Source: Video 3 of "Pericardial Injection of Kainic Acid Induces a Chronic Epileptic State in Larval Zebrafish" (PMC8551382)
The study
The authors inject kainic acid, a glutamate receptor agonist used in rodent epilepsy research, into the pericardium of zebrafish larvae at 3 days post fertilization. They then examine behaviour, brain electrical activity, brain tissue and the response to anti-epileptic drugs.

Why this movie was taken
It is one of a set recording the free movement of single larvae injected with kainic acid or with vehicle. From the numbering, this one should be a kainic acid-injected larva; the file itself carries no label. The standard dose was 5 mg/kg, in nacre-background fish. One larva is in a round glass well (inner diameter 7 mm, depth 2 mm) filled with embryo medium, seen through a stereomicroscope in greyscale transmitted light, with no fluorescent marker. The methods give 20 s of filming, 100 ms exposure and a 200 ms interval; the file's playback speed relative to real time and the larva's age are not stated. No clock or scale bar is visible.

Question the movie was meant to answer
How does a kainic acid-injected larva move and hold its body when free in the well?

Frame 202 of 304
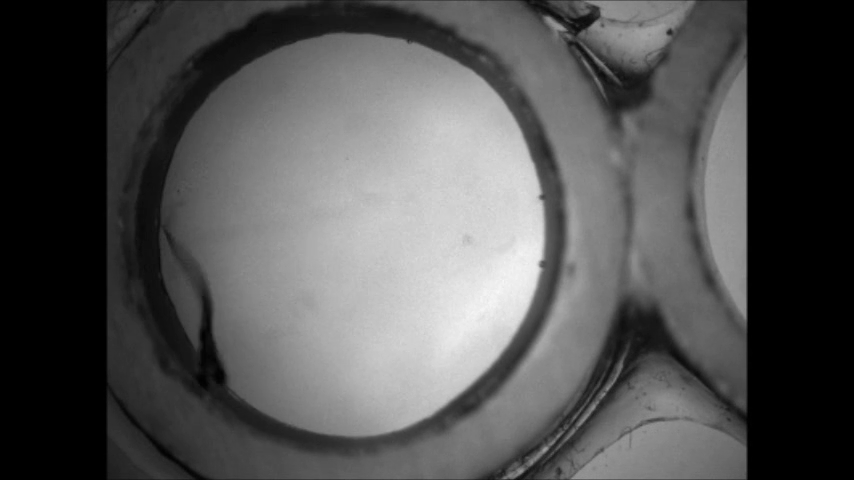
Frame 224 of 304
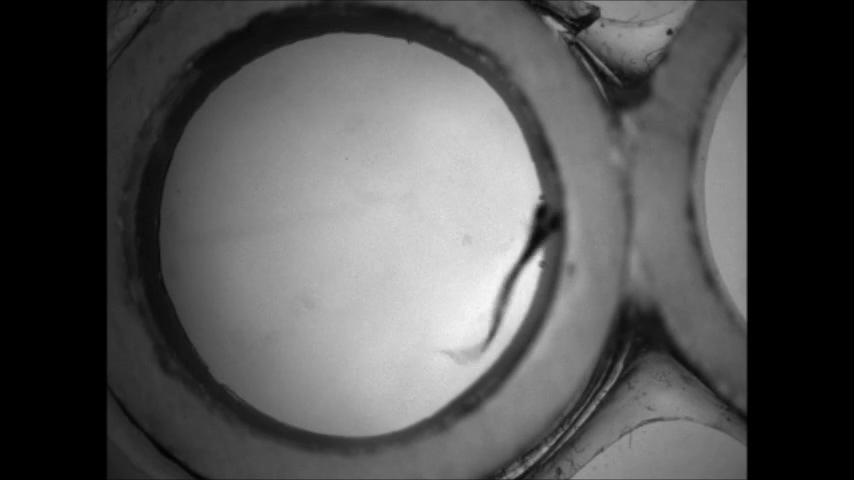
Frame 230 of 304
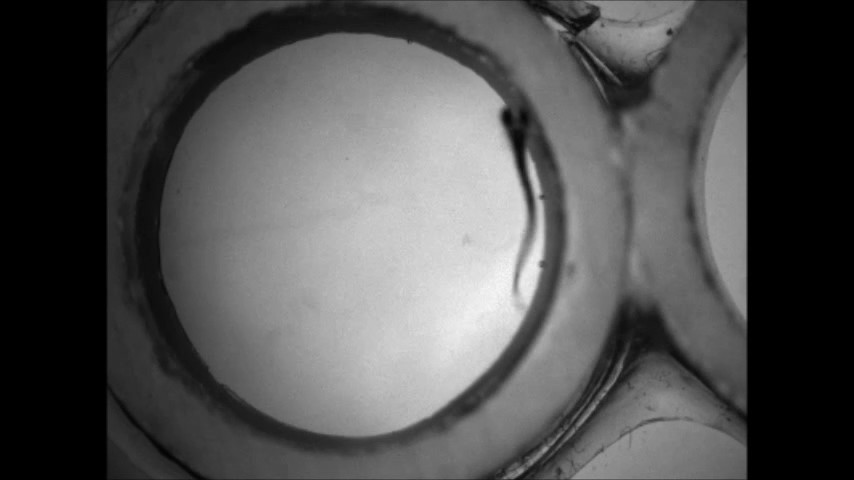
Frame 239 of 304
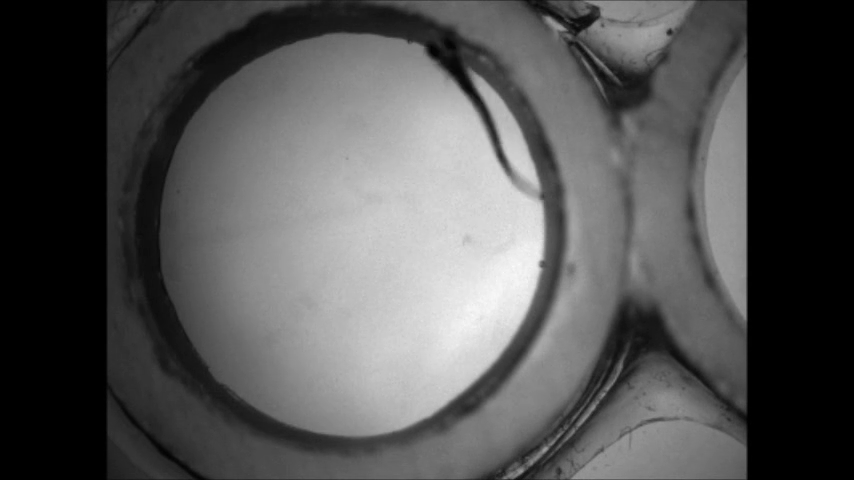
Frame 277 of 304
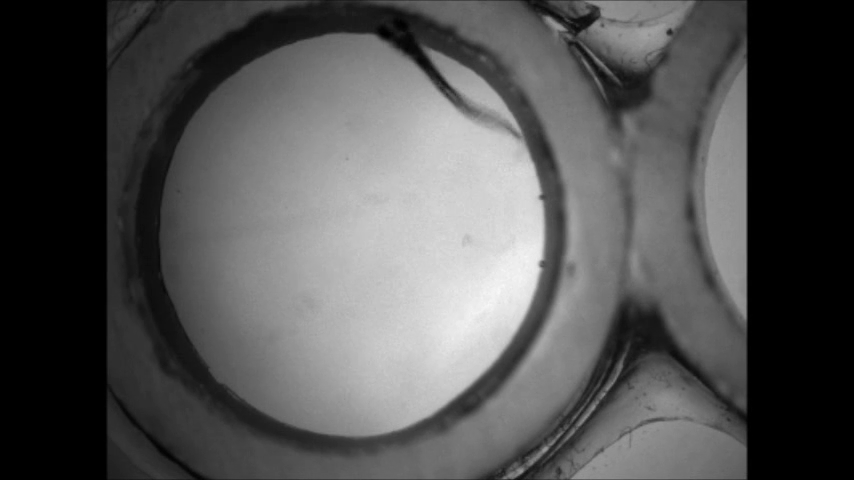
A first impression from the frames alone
The only clearly level swimming coincides with an apparent change in depth. Seen: through frame 190 the trunk is mostly sharp, with resolvable muscle segments. In frames 224, 230, 233, 239 and 241 the head and anterior trunk are darker and softer in all directions, while the wall keeps the same focus. The head also overlaps the dark rim (frames 224, 239), whereas at nearly the same places on the first lap it lay at or inside the rim edge (frames 140-143, 161). Frame 140 belongs to a faster run yet is sharper, so speed alone does not explain the blur. Inference: the second dash probably had a vertical component, and the larva then swam at another height in the 2 mm deep well. The notes describe stable level posture in this period but do not mention depth. Earlier tilting might therefore come from lying or swimming against the floor or the floor-wall corner, with balance better in open water, rather than from vestibular circuits failing and recovering. Whether it rose or sank cannot be told.

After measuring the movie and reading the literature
Larva leaves the focal plane, then swims level
In one dash by one zebrafish larva in a kainic acid study, the fish went out of focus while the well stayed sharp, and looked level during that stretch; the source paper already describes 'upwards darting' in this movie, and whether height itself restored balance is untested.

Three tests this claim needs are missing: a measured control in the other movies and blur by direction (both failed), and an objective roll angle (unreliable). What follows concerns one dash by one larva.

The larva went out of focus. I measured how sharply the trunk flank meets open water. It is about 2.5-3.0 pixels wide at rest and on the first lap, and 5.5 in frames 223-250. At similar speed, 11 first-lap exposures run 2.6-3.7; 10 of 12 second-lap exposures exceed that, including 9 of 9 in frames 220-244. Static structure outside the well keeps its sharpness, so the microscope was not refocused. Frames 199-202 are motion-blurred and do not count.

After swimming stops, the case is weaker than it first looks. Only 7 of 20 exposures stay above the first-lap maximum, the decline is uneven, and tail beating may add blur. By 286-304 all 7 are back at baseline. Slow return to the focal plane fits, but is inferred.

Posture goes with height only loosely. The fish looks level in 220-244, when it is most blurred, and tilted in 6 of 7 late sharp exposures. Against a simple rule, it is blurred but tilted at 214 and 217, posture is mixed at 247-283, and six sharp exposures (58, 61, 133, 142, 157, 298) show separated eyes. 'The only clearly level swimming' is therefore too strong. The rim overlap is also weak: similar overlap occurs in sharp frames on the left of the first lap.

The paper reports the vertical part: it cites Movie 3 for 'vigorous whirlpool swimming and upwards darting'. Figure 1 shows injected larvae commonly lacking a swim bladder, making a floor start likely; Figure 4 plots no depth or roll. The two document supplements are unrelated. Image_1.TIF and Figures 2, 3, 5, 6 and 7 were not opened. Among papers I opened, one notes defocus when seizing larvae move vertically, and one explains why a deflated bladder removes a righting moment. What remains new is only the coincidence in time of defocus and level posture.

I put a height change at 0.88 and upward at 0.82. That floor contact mainly caused the earlier tilt is 0.25; sustained swimming that rights the fish is at least as likely. By eye Movies 1, 2 and 4 show no such blur. Side and top views of vehicle, kainic acid and bladderless larvae would decide it.

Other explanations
1) Motion blur: seen at 91-94 and 199-202; against it at 220-244, matched-speed lap one is sharper in 11 of 11; may contribute at 247-283; 0.05 as main cause. 2) Refocus: static structure changes about 1%; below 0.02. 3) A level, dorsal view has softer flanks: not excluded by a measured level control; against it, tilted frames 214 and 217 are also wide (4.2, 3.8) and separated-eye sharp frames are 2.7-3.4; 0.10. 4) Sustained swimming itself rights the fish, with height a by-product: 0.40, not separable. 5) Vestibular failure and recovery: untestable here; 0.15. 6) Nose-up pitch mimicking level: not excluded from above, about 0.2 as a contributor.

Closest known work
Nearest opened: PMC8551382 (source) names upward darting in this movie and loss of posture; left as new is only their coincidence in time, in one event. PMC9514119 (opened): seizing eaat2a mutants lose image resolution when they move vertically out of focus; same optical effect, no posture. PMC10006170 (opened): roll righting by a body bend; model with deflated bladder gives no righting moment; does not test floor contact. PMC7874208 (opened): vestibular mutants cannot stay upright; different cause. Abstract only, not opened: PMC13678715 (fish swim to stabilise posture), PMC10849565 (sinking larvae compensate by posture and climbing), PMC12858796 (top-plus-side imaging).

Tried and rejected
Wrong well boundary in early scripts, diagnosed in a check and fixed in a check. Along-body versus across-body gradients printed only to frame 91, so blur direction in the key frames is unmeasured. Head-width roll measure failed through wrongly rotated crops; automatic eye separation was unreliable. Controls and head outline returned nothing. Rim overlap rejected as independent evidence. My earlier draft called 205-217 'already blurred' and 220-283 'level'; the numbers support only 214-217 and 220-244, so both are narrowed.

